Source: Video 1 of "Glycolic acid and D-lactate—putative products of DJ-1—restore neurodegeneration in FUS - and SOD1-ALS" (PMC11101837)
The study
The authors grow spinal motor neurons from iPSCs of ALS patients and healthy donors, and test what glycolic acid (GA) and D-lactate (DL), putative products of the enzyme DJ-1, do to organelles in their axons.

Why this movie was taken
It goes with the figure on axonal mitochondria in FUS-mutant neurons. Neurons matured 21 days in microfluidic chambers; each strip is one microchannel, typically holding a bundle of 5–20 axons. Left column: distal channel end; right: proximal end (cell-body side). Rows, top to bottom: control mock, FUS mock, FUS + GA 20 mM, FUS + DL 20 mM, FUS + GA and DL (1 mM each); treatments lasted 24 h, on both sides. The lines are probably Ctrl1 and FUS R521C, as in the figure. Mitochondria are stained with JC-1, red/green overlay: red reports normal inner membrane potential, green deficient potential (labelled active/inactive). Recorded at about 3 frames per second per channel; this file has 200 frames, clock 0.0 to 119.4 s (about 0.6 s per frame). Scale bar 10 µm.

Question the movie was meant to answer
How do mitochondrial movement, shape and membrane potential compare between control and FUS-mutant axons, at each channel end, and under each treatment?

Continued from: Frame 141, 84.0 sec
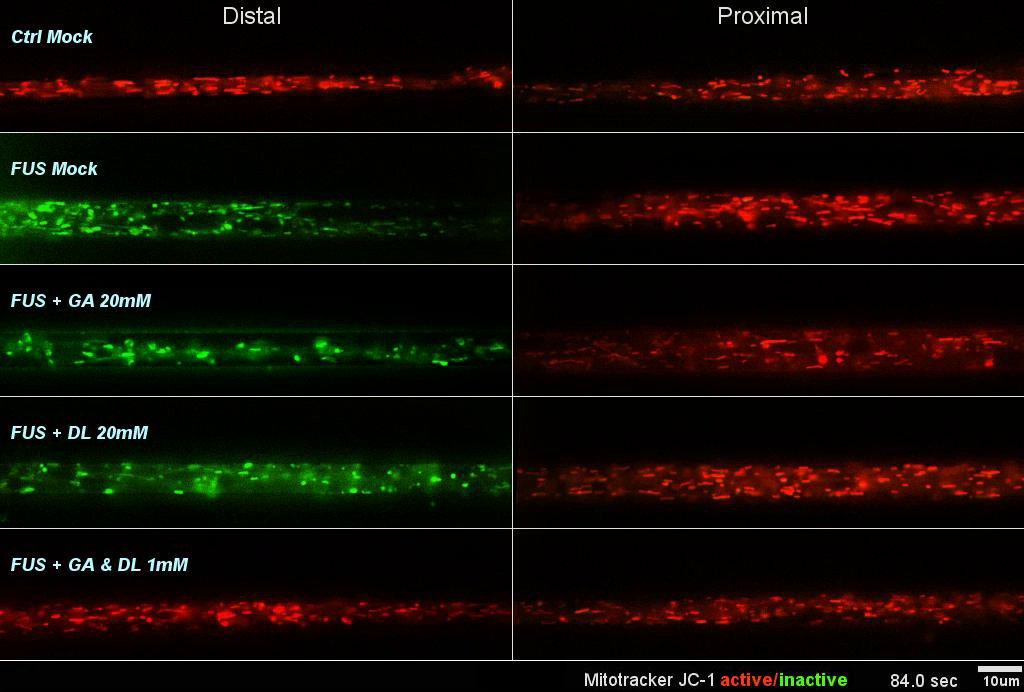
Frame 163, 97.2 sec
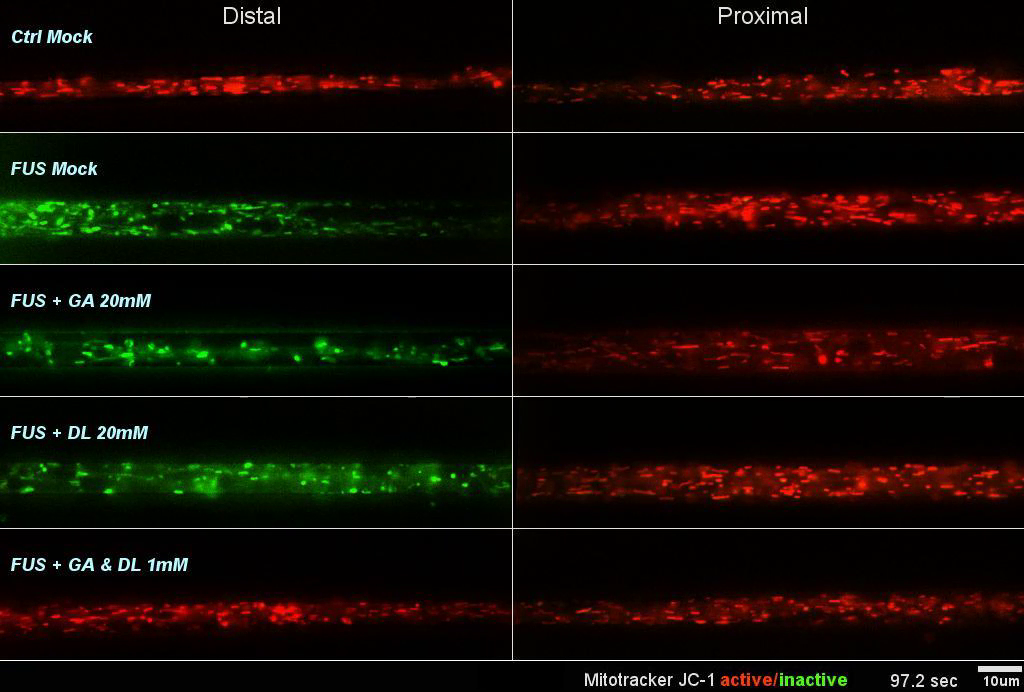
In proximal FUS axons given GA alone, the fast mitochondrion stays on its anterograde run. It covers about 20 µm distally in 13.2 s, averaging about 1.5 µm/s, without a clear pause or reversal. Since leaving its parking place it has gone nearly 40 µm, which fits persistent kinesin-driven transport on a largely continuous microtubule track. Keeping its length and JC-1 aggregate signal suggests that such travel does not itself cost it potential. A second elongated mitochondrion enters from the cell-body side at about 89 s and moves more than 10 µm distally at about 1.4 µm/s. The large round bodies still hold position.

A proximal control mitochondrion enters the same way at about 86 s and runs about 12 µm distally at 1.2 µm/s, passing over residents near the cell-body end so that they seem to bunch. Two others are entering untreated FUS axons.

At the distal end, the control retrograde run continues another 24 µm, and with both compounds a mitochondrion heads toward the cell body at about 1.9 µm/s. Distal FUS mock, GA and DL mitochondria remain depolarised without a run: 13 s more of proximal delivery brings no visible distal recovery.

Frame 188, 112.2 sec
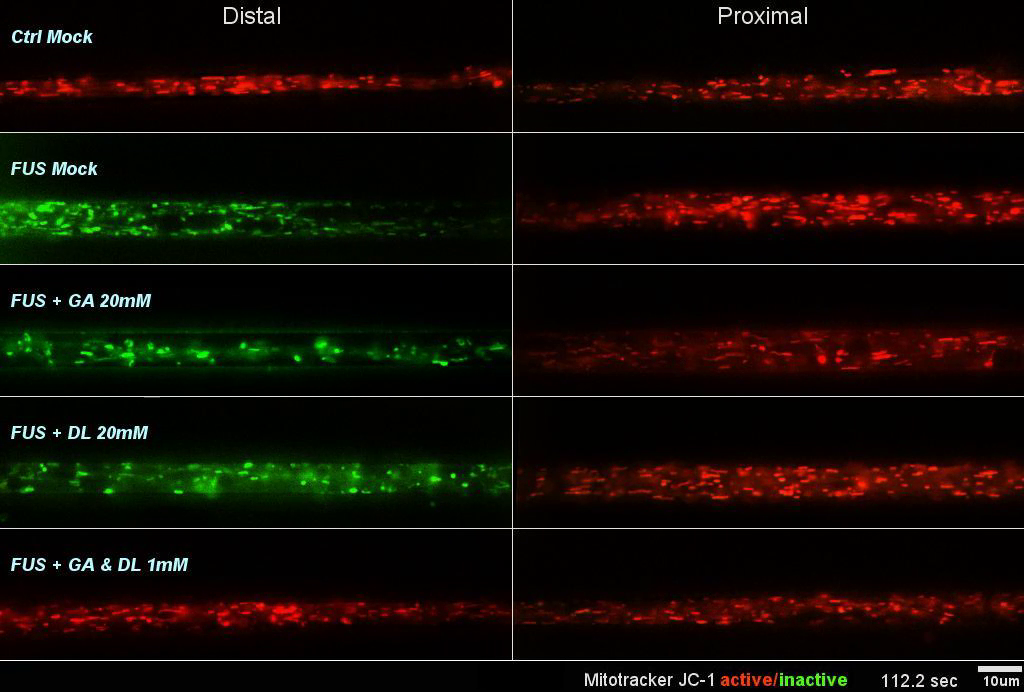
A mitochondrion in proximal FUS axons given GA alone reverses direction. The thin one that had crept distally past the large round bodies stops at about 97 s, then travels roughly 15 µm back toward the cell body at about 1 µm/s. Such a switch fits dynein taking over from kinesin on the same organelle, so both directions of transport work there. The second elongated GA mitochondrion meanwhile runs about 20 µm distally (1.3 µm/s). The round bodies stay fixed between them.

The proximal control mitochondrion continues along the bundle's edge toward the distal end. It covers about 15 µm in 15 s at roughly 1.2 µm/s, apart from a pause of about 2 s near 109 s as it passes a resident, and keeps its JC-1 aggregate signal. Two mitochondria in untreated FUS axons also run 11-14 µm distally. Speeds in all these proximal axons overlap, though single organelles cannot compare rates.

With both compounds, a distal mitochondrion travels about 30 µm toward the cell body at about 2 µm/s. Distal FUS mock, GA and DL mitochondria stay depolarised and show no run in either direction.

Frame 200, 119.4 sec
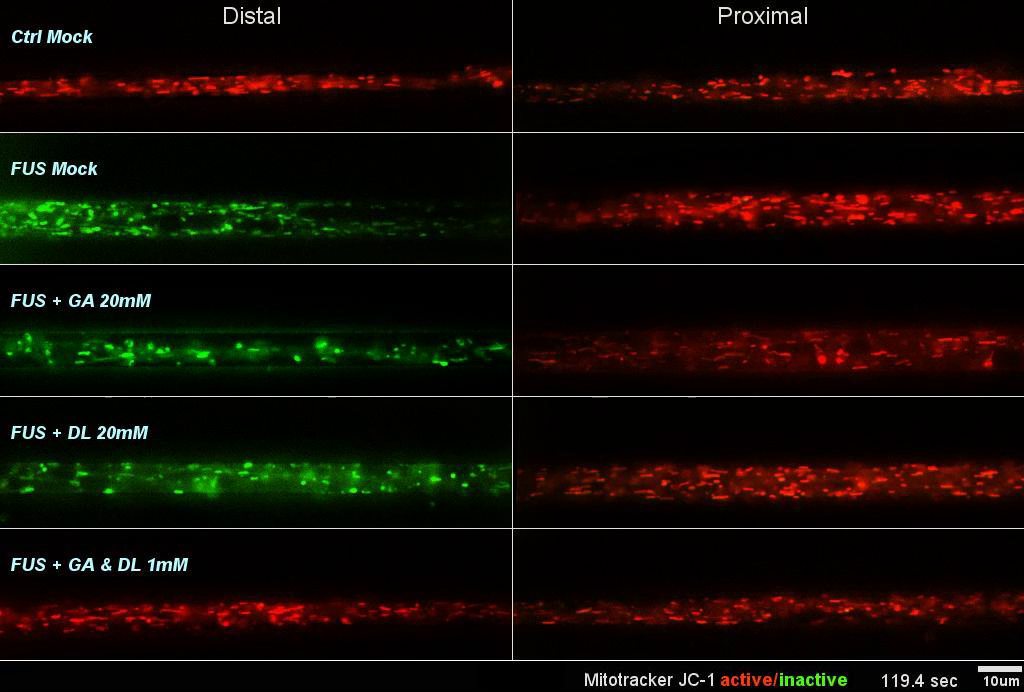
The polarised mitochondrion in proximal control axons keeps travelling distally, its leading end advancing about 8 µm in 7.2 s, or about 1.1 µm/s, until it reaches a resident mitochondrion at the bundle edge. It looks more compact there, most likely through overlap, so neither fusion nor fission can be inferred. It retains its JC-1 aggregate signal.

In proximal GA axons, the elongated mitochondrion runs another 8 µm or so distally until it overlaps the fixed round bodies. The one that had reversed toward the cell body stops at about 114 s and turns distally again by 2-3 µm, as expected if opposing motors share one cargo.

Distal FUS mock, GA and DL mitochondria end as they began, depolarised and without a run, while those given both compounds stay polarised, and one is still heading for the cell body. Two minutes without visible switching points to a sustained distal state, set up before recording. Potential and movement are lost together in the same distal bundles, and both are present together in control and doubly treated ones. Low ATP, damaged mitochondria or failed tracks could link them, but these single channels show association only.

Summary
Axonal mitochondria supply ATP and buffer calcium far from the soma. Motors move some along microtubules while many stay docked. JC-1 forms aggregates where inner membrane potential is normal and stays monomeric where it is low. From 0 s, mitochondria are polarised in all proximal axons, and also distally in control axons and FUS axons given both compounds. Distal mitochondria in FUS mock, GA and DL axons are depolarised, and no condition visibly switches by 119.4 s.

Movement follows the same split. Every proximal bundle, including untreated FUS, carries polarised mitochondria at about 0.5-1.8 µm/s. With both compounds one moves stop-and-go from 0 s and leaves view by about 77 s. With GA alone, what is probably one mitochondrion enters at 31 s, parks at about 60-73 s and then runs nearly 40 µm; another reverses at about 97 s. Untreated FUS axons carry one about 80 µm from 54 to 114 s. Distal control and doubly treated axons show runs both ways, such as 50 µm toward the cell body in control (70-97 s). No distal FUS mock, GA or DL mitochondrion makes a run; at most, one GA body creeps about 5 µm.

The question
Largely, for these channels. Potential: FUS loses it distally but not proximally, GA or DL alone leaves that loss, and both together resemble control, from first frame to last.

Movement: the distal deficit tracks the potential deficit. Proximal FUS transport looks normal without treatment, so the combination's visible effects are distal. This matches earlier work on FUS R521C and related lines at 21 days, where mitochondria and lysosomes were virtually arrested and potential lost distally only (PMC5780468).

Shape: distal GA and DL mitochondria are rounder, about 40% nearly round against about 20% elsewhere. Distal FUS mock ones are as elongated as control here, although earlier work found them shorter (PMC5780468). One channel per condition gives neither rates nor reproducibility.

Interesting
Low potential and arrest coincide distally, but the order is unknown. Depolarisation can act on motility: uncoupling lets PINK1 and Parkin degrade Miro, the motor adaptor (PMC3291531). Yet in this paper's matching lysosome movie, distal FUS mock, GA and DL lysosomes are nearly fixed too, while control and doubly treated ones run. That points to a shared cause such as low ATP or failed tracks, with moderate confidence, as those are separate channels. Local ATP sensors, microtubule plus-end imaging and a brief distal FCCP pulse in control axons, watching both organelles, would test it.

In HeLa cells lacking DJ-1, 1 mM GA or DL alone restored potential (PMC4133730). Here neither does at 20 mM, yet 1 mM of both coincides with normal distal potential. Either the products act together in FUS axons, or 20 mM is harmful, as the rounder distal mitochondria might suggest; this is a guess. Single compounds at 1 mM, a dose series and osmotic and pH controls would decide.

Large round bodies about 2 µm across in proximal GA axons stay polarised and fixed while mitochondria pass. I am confident they do not travel, but not what they are: swollen, clustered or tethered mitochondria. Electron microscopy with matrix and outer-membrane markers would tell.

